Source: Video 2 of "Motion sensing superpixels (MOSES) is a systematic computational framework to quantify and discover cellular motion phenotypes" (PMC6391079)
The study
The authors co-culture pairs of human esophageal epithelial cell lines as a model of the squamous-columnar junction, film them for days, and develop software to measure how the cell sheets move.

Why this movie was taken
It compares three cell pairings in two media. Two dyed populations were seeded on either side of a 500 µm wide divider in one well; the divider was removed after 12 h, the well washed and filming started. Left sheet: EPC2 (normal squamous esophagus, immortalised), green dye (CellTracker Green). Right sheet: red dye (CellTracker Orange). The dyes only mark which population a cell came from. Columns, left to right: EPC2 with EPC2, with CP-A (Barrett's esophagus line, columnar properties) and with OE33 (esophageal adenocarcinoma line). Top row: 0% serum; bottom row: 5% fetal bovine serum. Widefield imaging, one image per hour, 0 to 96 h (clock in each panel); contrast enhanced. Scale bar 500 µm.

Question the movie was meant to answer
How do the two sheets move and interact over time, and does this depend on the cell pairing and on serum?

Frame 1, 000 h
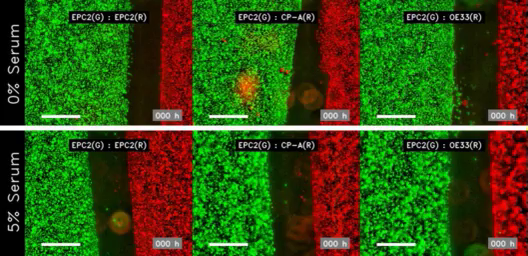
Each well holds two epithelial populations facing a strip of bare substrate, a scaled-down version of the junction where squamous esophagus meets columnar epithelium. EPC2 cells, marked with CellTracker Green, face either more EPC2, Barrett's CP-A cells or OE33 adenocarcinoma cells, marked with CellTracker Orange. In epithelia generally, a free edge releases cells from contact inhibition: front cells extend lamellipodia and pull followers through cadherin junctions, while crowding and division behind help the advance. When the sheets meet, they may stop, intermix or push one another, depending on relative motility, adhesion and crowding. Serum adds growth factors and probably calcium, which could alter both migration and cell-cell adhesion.

At this point neither side has visibly migrated. Every pair is still separated by a cell-poor gap, mostly 400-550 µm wide but narrowing to about 270 µm in the upper part of the serum-free CP-A well, with the fairly straight margins left by the divider. A few stray cells or fragments lie in it, most clearly beside EPC2 in the serum-free OE33 well. In the serum-free CP-A well a compact Orange-positive patch already sits deep within EPC2, so it cannot be later invasion. EPC2 forms a fine, dense lawn without serum and also in the serum self-pair, but is coarser opposite CP-A and OE33 in serum, suggesting early clustering there, though uneven seeding is possible. OE33 is also clumped, consistent with cohesive islands. The dyes report origin only, and no contact between sheets has begun.

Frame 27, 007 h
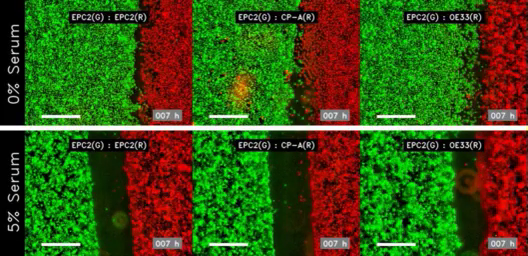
Without serum, both epithelia are closing the gap by migrating into it. EPC2 facing EPC2 is reduced to a narrow, ragged slit with first contacts low down, and CP-A has reached or nearly reached EPC2 in the upper part of its well. The Orange-labelled fronts advanced about 170-300 µm in 7 h (roughly 25-45 µm/h), too fast for division to be the main driver. In the EPC2 pair, the Orange-labelled side covered about 250 µm and its twin only about 100 µm despite being the same line, so local density, dye or seeding can bias the advance. EPC2 facing OE33 behaves differently: its margin loosens into scattered cells that reach well into the gap, suggesting weak cohesion, while OE33 advances more compactly. CP-A also sends out loose leading cells, so loosening is not special to EPC2 or to the carcinoma.

With serum, the gaps of the EPC2 self-pair and CP-A well barely narrow. In the third well OE33 bulges forward noticeably and EPC2 advances more modestly, by up to about 120 µm. EPC2 became coarser after starting finer in its self-pairing, which favours active serum-dependent clustering over uneven seeding. Stronger cell-cell adhesion, perhaps calcium-cadherin based, may pull cells together and restrain spreading.

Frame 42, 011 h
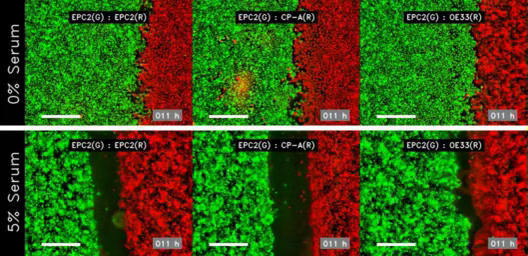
Without serum, the epithelia have gone from closing the gap to meeting. In all three wells the free edge is largely gone, and only small cell-poor pockets remain along a ragged contact line. EPC2 facing OE33 fills in its loose front until a nearly continuous sheet abuts the carcinoma. That weakens my earlier reading of weak cohesion: the scattered cells look like a transient leading zone that followers caught up with. Some Orange-labelled cells lie among Green-labelled ones at the EPC2 and CP-A contacts, but mixing stays local. Contact inhibition of locomotion may now be slowing the fronts, though it is too early to see whether the boundaries hold.

With serum, the fronts behave unequally. Orange-labelled EPC2 advances roughly 80-130 µm while its Green-labelled counterpart and the CP-A pair scarcely move. Facing OE33, EPC2 sends out cohesive, multicellular bulges, the largest advancing about 150 µm, as OE33 also creeps forward. This is not only a front effect: cells far behind the margin also shift 70-115 µm toward OE33, so the sheet is streaming as a body. Signals from OE33 could encourage this, but local density is an equally plausible explanation.

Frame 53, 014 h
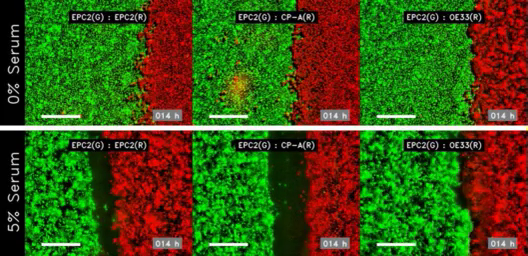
Without serum, the sheets have shifted from filling space to holding a contact line. The last cell-poor pockets shrink, and the borders move little compared with the earlier closure. CP-A and OE33 encroach perhaps 40 µm on EPC2, near the limit of what can be judged here. Contact inhibition and crowding probably restrain both sides. Orange-labelled cells still speckle the EPC2 self-contact and the lower CP-A contact, whereas OE33 meets EPC2 along a cleaner line.

With serum, EPC2 facing OE33 surges forward as a whole. Cells up to about a millimetre behind the margin travel roughly 90-150 µm toward OE33 in 3 h, while the margin itself gains much only where it was recessed. A narrow slit remains, with apparent contact low down. The interior moving faster than much of the edge should crowd cells up behind it. EPC2 in the other serum wells stays still, so the surge goes with this partner or this well rather than with serum alone. Orange-labelled EPC2 gains another 100 µm or so on its static twin; this same-sided bias appeared without serum too, pointing to seeding density or dye rather than cell identity. CP-A only creeps, leaving about 400 µm open.

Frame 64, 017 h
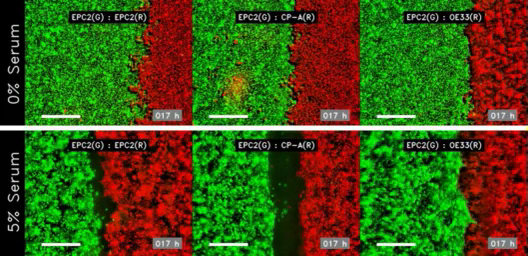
With serum, EPC2 and OE33 have gone from approaching to pressing against each other: the slit seen at 14 h has closed to an almost continuous contact. EPC2 fills its recess, its front brightens and smooths, and the lower bulge narrows to a pointed tip wedged against OE33. Cells within a few hundred micrometres of the margin still stream toward it by roughly 100 µm, so crowding from behind probably adds to the bright rim, with leaders and OE33 resistance also possible. More than a millimetre behind the border, however, EPC2 stops at about 15 h and then begins to move away from OE33. The sheet is therefore starting to pull in two directions while its front is still advancing.

The other serum wells are still closing from one side. Orange-labelled EPC2 gains up to about 140 µm in broad lobes, narrowing the gap most in its upper part, while its Green-labelled twin hardly moves. CP-A now advances roughly 75 µm, its front absorbing stray cells, as EPC2 stays still. EPC2's advance toward OE33 alone keeps a partner-specific signal possible, but density is not excluded.

Without serum, the CP-A and OE33 borders shift only about 10-30 µm toward EPC2. The EPC2 self-border yields up to about 65 µm, and only low down, while Orange-labelled cells speckle further in. Mixing stays local.

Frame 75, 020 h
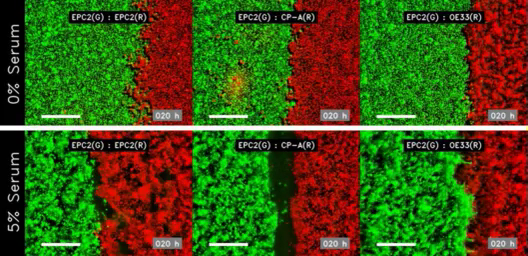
With serum, EPC2 facing OE33 is pulling apart in direction: its front still pushes on OE33 while its interior already retreats. The turnaround that began more than a millimetre back spreads toward the border at roughly 250-300 µm/h, and by 20 h cells up to about 1 mm behind the front have moved as much as 150 µm away from OE33. Meanwhile the pointed tip seen at 17 h is absorbed into a broad lobe that advances some 50-100 µm, so that leader was transient. Thin strands now fringe the lobe and reach in among OE33, probably protrusions or small leader groups. OE33 still holds, and slightly deepens, the recess above. A reversal that starts far from OE33 suggests tension from within EPC2, probably contractile, rather than a push at the contact.

In the EPC2 self-pair, Orange-labelled lobes reach their still-static twin, leaving a narrow pocket low down. Voids open behind this front, suggesting that the sheet is stretching faster than cells fill in. CP-A gains roughly 90 µm more as a smooth front, while EPC2 creeps at most slightly low down; about 150-300 µm stays open.

Without serum, all three borders drift at most a few tens of micrometres toward Green-labelled EPC2, consistent with continued contact restraint.

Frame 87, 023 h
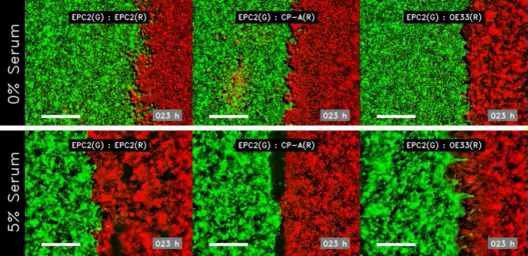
With serum, EPC2's retreat from OE33 now reaches its front. The lobe holds until about 21 h, then recedes roughly 100-150 µm, the last part of the sheet to turn: cells a millimetre behind it travel just as far in the same direction. OE33 takes the vacated ground by thinning, since its cells beside the border follow by only about 70 µm and those deep in its sheet hardly move. OE33 therefore looks less like the engine of this recoil than a follower, and contraction or pulling within cohesive EPC2 is the likelier start, although forces are not measured. EPC2's strands do not retreat with it: their tips hold or lengthen before shortening slightly late on, leaving EPC2 spikes embedded among OE33. They are probably anchored leader cells or tethers stretched between the retreating sheet and its old adhesions, rather than invading fingers.

CP-A advances about another 100 µm and first touches EPC2 midway along a modest EPC2 bulge, leaving slits on either side. In the EPC2 self-pair, most of the front pocket closes, but voids persist or open in the Orange-labelled sheet, supporting stretching faster than infill.

Without serum, the borders barely move, consistent with continued contact restraint.

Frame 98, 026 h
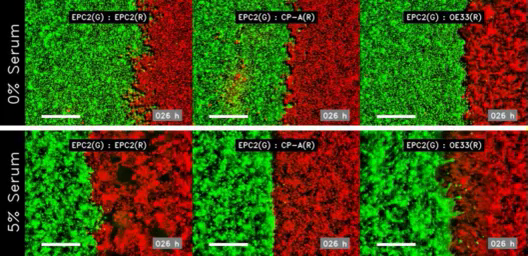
With serum, CP-A has finished closing the wound and is now displacing EPC2. Its front gains about 150 µm where the gap was still open, sealing the slits into a nearly continuous contact. The EPC2 bulge that made first contact is pushed back roughly 80-100 µm, leaving a much straighter border. EPC2 brightens along its lower rim during this retreat, which fits cells crowding under pressure from CP-A, although contraction within EPC2 could do the same.

Facing OE33, EPC2 keeps receding by about 100-150 µm, and its strands now withdraw with the sheet. They therefore look like yielding tethers or leaders being reeled in, rather than the firm anchors I suggested at 23 h. OE33 behind them stays dim, consistent with thin spreading.

In the EPC2 self-pair, the border only reshapes locally: Green-labelled EPC2 bulges forward low down and yields slightly higher up. Voids persist and shift within the Orange-labelled sheet, so it remains under-filled.

Without serum, the borders scarcely move, showing sustained mutual restraint.

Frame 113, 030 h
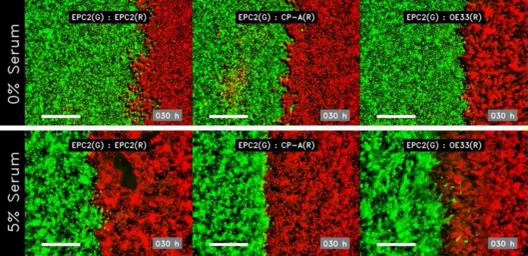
With serum, EPC2 keeps yielding to both partners, but its sheet gives way in two different manners. CP-A advances steadily by roughly 95 µm along a nearly straight line, its cells moving as one block far behind the front. EPC2 cells a few hundred micrometres behind that border shift only about 15 µm, so the ground is taken by squeezing EPC2, and its bright rim fits compression.

Facing OE33, EPC2 recedes roughly 100-170 µm and its near interior travels with the edge, so this sheet is relocating rather than being squashed against a static rear. Its cells also stream about 90-150 µm along the border toward its low end, and the streaks within EPC2 fit this flow. Its upper spike shortens into the sheet, but other strands separate into short pieces left among thinly spread OE33. This corrects my 26 h account of strands simply being reeled in: some probably snap or shed cells when adhesion to the substrate outlasts adhesion to followers.

In the EPC2 self-pair, the border is nearly stationary. One void in the Orange-labelled sheet grows, mostly by 28 h, to about 400 µm long as lower voids fill, so tension may be pulling cells from one place while others spread elsewhere.

Without serum, the EPC2 self-border holds on average and OE33 barely gains, while CP-A still creeps about 25 µm.

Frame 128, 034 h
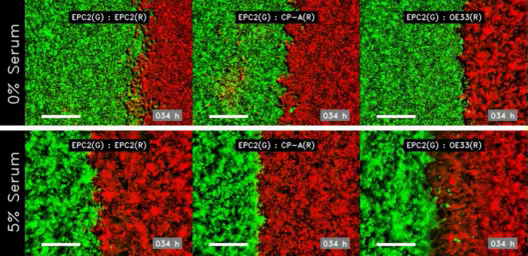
With serum, EPC2 heals the large void in its Orange-labelled sheet while its border with the Green-labelled twin holds. The hole narrows to a slit by 32 h and is nearly gone by 34 h. Its sides converge at several tens of micrometres per hour, too fast for division alone, so flanking cells probably crawl or spread in as the tension eases. A contractile actin cable could help, but cannot be seen. My 26 h "under-filled" state was therefore temporary.

CP-A displaces EPC2 by roughly another 85 µm, slightly less evenly than before, with a small EPC2 projection lagging low down. Neighbouring cells are still largely coupled.

Facing OE33, EPC2 retreats by about 80-100 µm while the flow within it turns round: its interior now streams up to about 200 µm along the border toward its upper end, and less near the margin. Such sideways shear suggests a cohesive sheet moving collectively, and the blurring of its earlier streaks probably reflects this rearrangement rather than simple compaction. Several Green-labelled pieces stay near their old positions among thinly spread OE33 as the sheet leaves, supporting shedding over reeling in.

Without serum, borders shift at most a few tens of micrometres, so mutual restraint persists.

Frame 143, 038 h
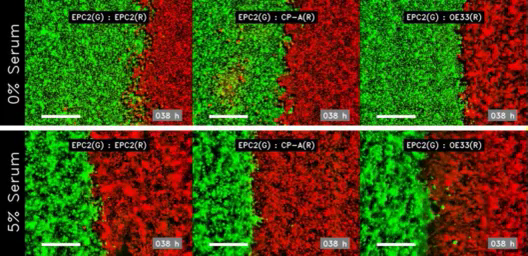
With serum, EPC2 still yields to both partners. CP-A gains about another 85 µm along most of its front, the same pace as before, so nothing yet brakes it. The low EPC2 projection recedes less and now stands out more, so cells there probably grip the substrate or their neighbours more strongly.

Facing OE33, EPC2 retreats unevenly, by roughly 30-120 µm, somewhat slower on average than before. Its interior moves away from OE33 by about 90-125 µm, and slanting streaks and dark gaps return within the sheet, so pulling and internal flow continue. Green-labelled pieces remain just beyond the border, while OE33 behind them looks less sparse, suggesting infill from the denser sheet.

In the EPC2 self-pair, the Orange-labelled sheet shifts about 60-75 µm toward a border that hardly moves, so its cells probably pack into formerly sparse ground. Only at the low end do Green-labelled cells gain perhaps 50-60 µm, near a void at the field's edge in the Orange-labelled sheet. Reduced resistance there could allow this local push.

Without serum, the borders hold. The Orange-positive patch deep within EPC2 in the CP-A well barely shifts in this interval, though it has crept roughly 200 µm and spread since the start; it is more likely stray or carried-over cells than invasion.

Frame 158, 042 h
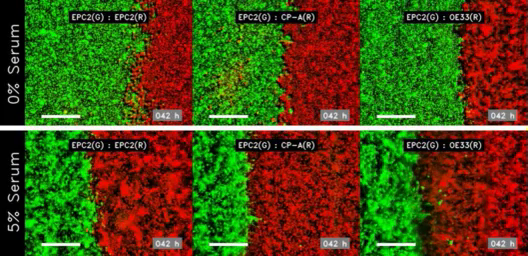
With serum, EPC2 keeps retreating from OE33, by roughly 75-130 µm in the upper and middle border and a little less at the low tip, which gives way mostly after 40 h. Its interior withdraws about as far, and swings back 100-150 µm along the border toward the low end. Thin EPC2 strands first bridge a dark pocket to a shed piece. By 42 h that bridge is no longer clear and the pieces lie isolated among OE33, again suggesting tethers that snap rather than invading cells. The dim OE33 zone widens behind the retreat, as expected if few cells cover more ground, although division also dilutes the dye. The infill suggested at 38 h has therefore not restored the dense sheet.

CP-A gains about 65 µm and for the first time moves more slowly. Cells within EPC2 travel far less than its edge does, so increasing crowding is a probable brake. The EPC2 projection still lags.

In the EPC2 self-pair, the low edge void largely fills and the Green-labelled push stops, yielding perhaps 25 µm. Orange-labelled cells still drift toward the border, by about 30 µm beside it and up to 90 µm farther away. The low push therefore looks like a temporary local imbalance.

Without serum, the borders hold.

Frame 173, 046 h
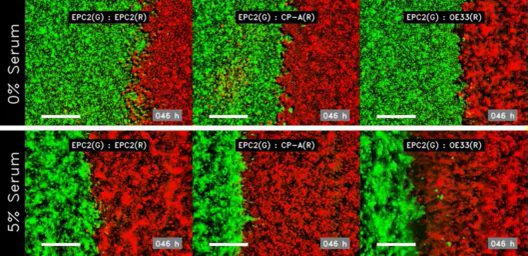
With serum, OE33 keeps gaining ground from EPC2, but the retreat stays uneven. EPC2 gives up roughly 65-100 µm in the upper and middle parts, while its low pointed tip loses perhaps 50 µm or less, so cells there probably grip better or meet less resistance. The shed Green-labelled pieces drift only 10-50 µm as the sheet leaves, further evidence that they have lost their connection to it. A dim band remains between the compact EPC2 edge and bright OE33, suggesting thinly spread OE33, though bare patches cannot be excluded.

CP-A gains another 65 µm or so, so the slowing seen at 42 h has not become a stop. The EPC2 projection recedes about half as far as the front and stands out as a thin spike, consistent with a few anchored cells trailing the coupled line.

In the EPC2 self-pair, the border holds within a few tens of micrometres while the Orange-labelled sheet slides past it. Orange-labelled cells stream roughly 90-175 µm along the border toward its low end, while Green-labelled cells beside them hardly move. The contact thus acts as a slip plane between an active sheet and a resting one, showing that a still border need not mean still cells.

Without serum, all borders hold, with only local reshuffling in the mixed EPC2 zone.

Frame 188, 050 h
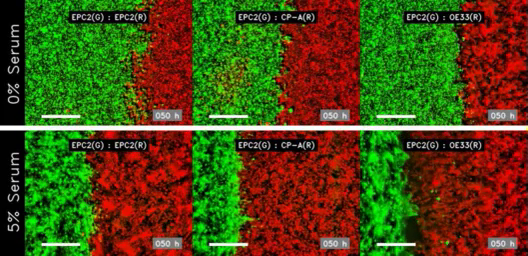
With serum, EPC2 retreats from OE33 faster than OE33 fills in behind it. EPC2 loses roughly 50-100 µm along most of its edge, and this time the low tip, which had been lagging, gives up about 75 µm, so its grip is weakening. Within the sheet, cells well behind the edge stream about 150 µm along the border toward its upper end while those near the edge shift much less. A dark pocket beside and below the tip enlarges. That makes locally bare or very sparse substrate more likely than I allowed at 46 h, and it strengthens the case for EPC2's own contraction or flow, since direct pushing by OE33 would require contact there. The shed pieces drift only about 35-40 µm.

CP-A gains only about 30-40 µm, so it is now slowing strongly, probably against rising crowding. Its spike of EPC2 persists, with a detached fleck left beyond the tip.

In the EPC2 self-pair, the Orange-labelled sheet keeps streaming about 90-175 µm toward the low end of the border, and cells farther away also turn away from Green-labelled EPC2 by up to about 120 µm. The low Green-labelled bulge yields perhaps 40 µm, straightening the border. Its fringe stays mixed, but only over a narrow band.

Without serum, all borders hold while cells in the mixed EPC2 zone keep reshuffling.

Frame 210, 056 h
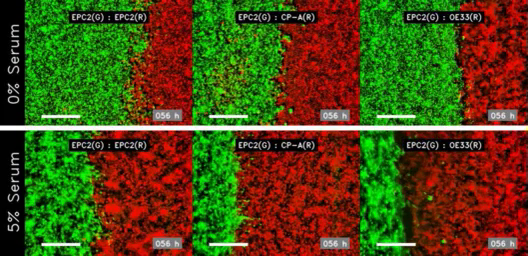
With serum, EPC2 facing OE33 now loses its projections more than its whole front. The low pointed tip collapses by roughly 150-200 µm, most clearly from 053 h on, and the upper spike recedes by about 65-100 µm. Recesses between them hardly move, so the edge straightens. The last attachments there have probably let go, leaving cohesion, possibly with edge contractility, to smooth the margin. Behind it the interior streams about 200 µm along the border toward the upper end. A dark strip now lies along much of the edge, which further supports retraction outpacing OE33 infill. The shed EPC2 pieces drift about 35-110 µm toward EPC2, suggesting that the surrounding OE33 slowly carries them forward.

CP-A gains only about 35 µm and the cells behind its front stop following, so its collective drive has faded. The thin EPC2 spike persists amid fine strands.

In the EPC2 self-pair, the Orange-labelled sheet turns and moves about 115-210 µm away from its twin. The Green-labelled margin follows by 25-95 µm, most low down, with a mixed fringe, while cells deeper in that sheet hardly move. Green-labelled EPC2 is thus probably spreading into ground its partner vacates rather than pushing it back.

Without serum, all borders hold.

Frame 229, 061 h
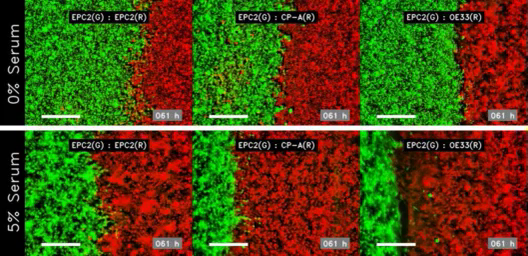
With serum, the Orange-labelled EPC2 sheet circulates and draws its matched twin along at the margin. Orange-labelled cells move about 50-140 µm away from the border and 65-150 µm toward its upper end, while nearby Green-labelled cells shift only about 30 µm and those deeper in hardly at all. The border still advances 40-80 µm, with a mixed fringe reaching further low down. The flow is therefore coupled only near the contact, perhaps as Green-labelled cells stretch into less crowded ground.

Facing OE33, the EPC2 retreat slows modestly, to about 40-65 µm, and most of the dark strip shrinks to a sharply bounded slit low down. EPC2's interior still streams about 150-180 µm along the border, sliding past a nearly straight edge. The shed piece nearest the slit moves about 75-90 µm toward EPC2, whereas the upper pieces barely shift. Thin OE33 is probably creeping forward and catching up with the retracting edge, so the 56 h imbalance is easing.

CP-A gains about 25-40 µm, the same slow creep as in the previous interval, and the EPC2 spike recedes with the border.

Without serum, all borders hold.

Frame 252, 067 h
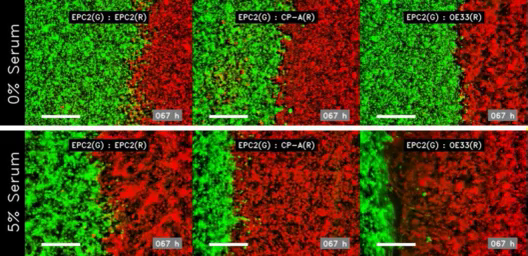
With serum, EPC2's retreat from OE33 quickens again, so the easing I described at 61 h was brief. The edge gives way by roughly 70-120 µm, while the interior streams about 125-200 µm along the border and the edge itself hardly slides. Its sharp rim becomes a dim, streaked border, probably a thin layer or tethers under tension and sideways shear, though defocus from cells piling up or lifting could also blur it. The slit becomes hazier but persists, and OE33 stays thin beyond it. The shed EPC2 pieces shift about 75-110 µm toward the sheet, so OE33 probably creeps after the retreating edge and carries them along.

In the EPC2 self-pair, the Orange-labelled sheet keeps circulating, moving about 15-150 µm toward the upper end of the border, least beside its low part, and 25-130 µm away from it. Green-labelled cells gain perhaps 40-80 µm within a mixed fringe. Nearby Orange-labelled clumps lengthen into slanted streaks, as expected where a moving sheet shears past a slower one.

CP-A creeps only about 25 µm over 6 h, so its advance is nearly spent, and the EPC2 spike stays in place. Without serum, all borders hold.

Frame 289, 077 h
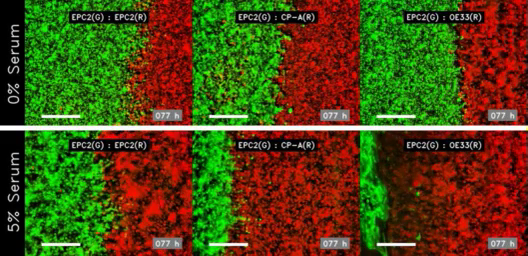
With serum, EPC2 facing OE33 is retracting and streaming along its own margin at the same time. The edge gives up roughly 40-200 µm, most at its two ends, leaving the middle as a bulge. Cells inside travel about 150-300 µm along the border toward its upper end, fastest away from the edge. Meanwhile the clumped lawn turns into bright, fibrous bands, many running roughly along the margin, and these dominate by 75-77 h. Shear within the stream probably aligns the cells, with condensation under EPC2's own contractility, folding or lifting as additional possibilities. The dim rim of 67 h has become sharp again, so it was a passing stage. Compression by OE33 looks less likely as the main cause, because the OE33 nearby stays thin with a dark strip low down. The shed EPC2 pieces move another 90-140 µm toward the sheet, supporting OE33 creeping after it.

In the EPC2 self-pair, Green-labelled cells gain perhaps 65-120 µm midway while the low mixed fringe holds. The Orange-labelled sheet turns again: its far cells now move 120-280 µm toward the low end while those near the border still move little net distance. A swirl is therefore continuing, although its void fills by about 72 h and streaks become compact clumps.

CP-A creeps about 20 µm past its stationary EPC2 spike. The serum-free borders hold.

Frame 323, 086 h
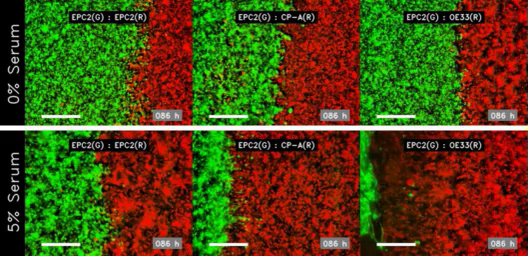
With serum, EPC2 facing OE33 keeps retracting, and is now leaving adhesions behind. Its main edge gives up roughly 100-150 µm, most where the middle bulged, so the margin straightens again. Its remaining cells still stream, by up to about 200 µm, along the border toward its upper end. From about 080 h thin looping strands emerge at the low, trailing end of this stream and by 086 h stand clear of the sheet over dark, probably sparse ground. They are likely retraction tethers or stretched cells still gripping the substrate, which favours EPC2 movement and contractility over OE33 pushing. Shed EPC2 pieces drift about 85-90 µm toward the sheet, consistent with thin OE33 creeping after it.

In the EPC2 self-pair, flow turns along the border. Orange-labelled clumps travel around 200 µm toward its low end and 50-135 µm toward the Green-labelled side, while a Green-labelled tip slides roughly 100 µm the same way. The low mixed fringe is carried along and narrows, yielding about 100 µm. The Orange-labelled sheet has thus reversed its earlier course, so it swings to and fro past its steadier twin.

CP-A creeps by 25 µm at most beside its EPC2 spike, and the serum-free borders hold.

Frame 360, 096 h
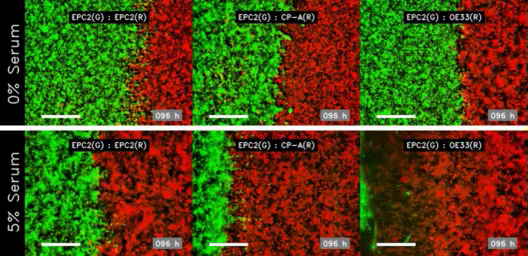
With serum, EPC2 facing OE33 has withdrawn almost out of view, losing another 50-130 µm and nearly disappearing from the upper part. Its streaming along the border has stopped. The low tethers narrow from looping strands to essentially one, which shifts inward but still trails the sheet, so most attachments are probably yielding or detaching. OE33 beside it creeps perhaps 30-70 µm after EPC2, and shed EPC2 pieces move about 40-55 µm, so both still follow the retreat. The faint Green haze over thin OE33 is probably contrast stretching as bright EPC2 leaves, not EPC2 invasion.

In the EPC2 self-pair, Orange-labelled clumps travel roughly 50-100 µm toward the low end of the border and bend into curved streaks, suggesting swirling flow. The whole border gives back about 25-65 µm toward Green-labelled EPC2.

CP-A's border has almost stopped, moving 25 µm at most, with flecks of EPC2 still marking its old spike, and all serum-free borders hold. Over 96 h, serum therefore separates the pairings: between matched sheets the border wanders while the Orange-labelled side circulates, CP-A displaces EPC2 and then stalls, and EPC2 never stabilises against OE33. Without serum, every pairing settles into mutual restraint.

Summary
Epithelial sheets released beside bare substrate migrate into it, meet, and then settle by balancing traction, cohesion and crowding. Without serum, all three pairs close most of the gap by about 11 h. Their borders then shift only slightly, roughly 100 µm toward EPC2 for CP-A and OE33 from 20 to 96 h, nearly all before 56 h.

With serum, EPC2 clumps within hours and closure is slower: OE33 meets EPC2 by 17 h, Orange-labelled EPC2 reaches its twin by about 20 h, and CP-A touches EPC2 by 23 h. The EPC2 self-border then wanders by up to about 200 µm and ends near its contact position, while the Orange-labelled sheet heals voids (34 h) and swings to and fro past an almost resting twin (34-96 h). CP-A displaces EPC2 as a block at about 20-25 µm/h until 38 h, squeezing EPC2 against a nearly still interior, and slows strongly after 46 h; residual creep from 56 to 96 h totals about 100 µm. EPC2 facing OE33 first surges toward it as a whole sheet. It then turns back, starting more than a millimetre behind the border at about 15 h and reaching the front at about 21 h. It retreats more than 1 mm while streaming along the border (46-86 h), leaving tethers and shed pieces, and has almost left view by 96 h.

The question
Sheet interaction depends on both pairing and serum. Without serum, every pair forms a nearly stable border; partner identity mainly alters mixing, which is broadest between EPC2 sheets (20 and 96 h). With serum, the pairings diverge: the EPC2 self-border stays near its position, CP-A displaces EPC2 and nearly stops, and EPC2 never stabilises against OE33 (compare 20, 38, 56 and 96 h). Each condition here is one well, but companion serum wells of the same study repeat all three outcomes, and CP-A still displaces EPC2 when the dyes are swapped, so dye is an unlikely cause. The mechanism is less clear. Seeding density is uncontrolled, and in other epithelia density differences alone move the border between identical sheets, partly through myosin activity (PMC9276766). The serum component responsible is unknown, and no forces are measured.

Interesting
1. EPC2 may retract from OE33 rather than be pushed. Its interior reverses hours before its front (15-21 h), the sheet then travels as fast as its edge while deep OE33 stays still, and a dark strip opens between them (56 h). I am fairly confident of the order; why the interior turns is unknown, and events outside the field could pull it. Test with membrane and nuclear labels over the whole sheet, traction force microscopy, and myosin inhibition or laser ablation of EPC2.

2. Cells may mix inside a sheet whose border holds. In the serum-free CP-A well, the Orange-positive patch present within EPC2 from the start shifts roughly 200 µm, about doubles in area by 26 h, and becomes scattered speckles by 56-96 h. Confidence is low to moderate, since settling debris or dye transfer could contribute. Track heritable nuclear reporters.

3. A few EPC2 cells may anchor in the advancing CP-A front. Their low spike lags at 38 h, sheds flecks by about 50 h, and its tip stays fixed from about 67 h while the border creeps past. Stronger substrate adhesion or local CP-A weakness could explain it. Confidence is low, from one site. Image focal adhesions and cadherins, and repeat on patterned substrates.

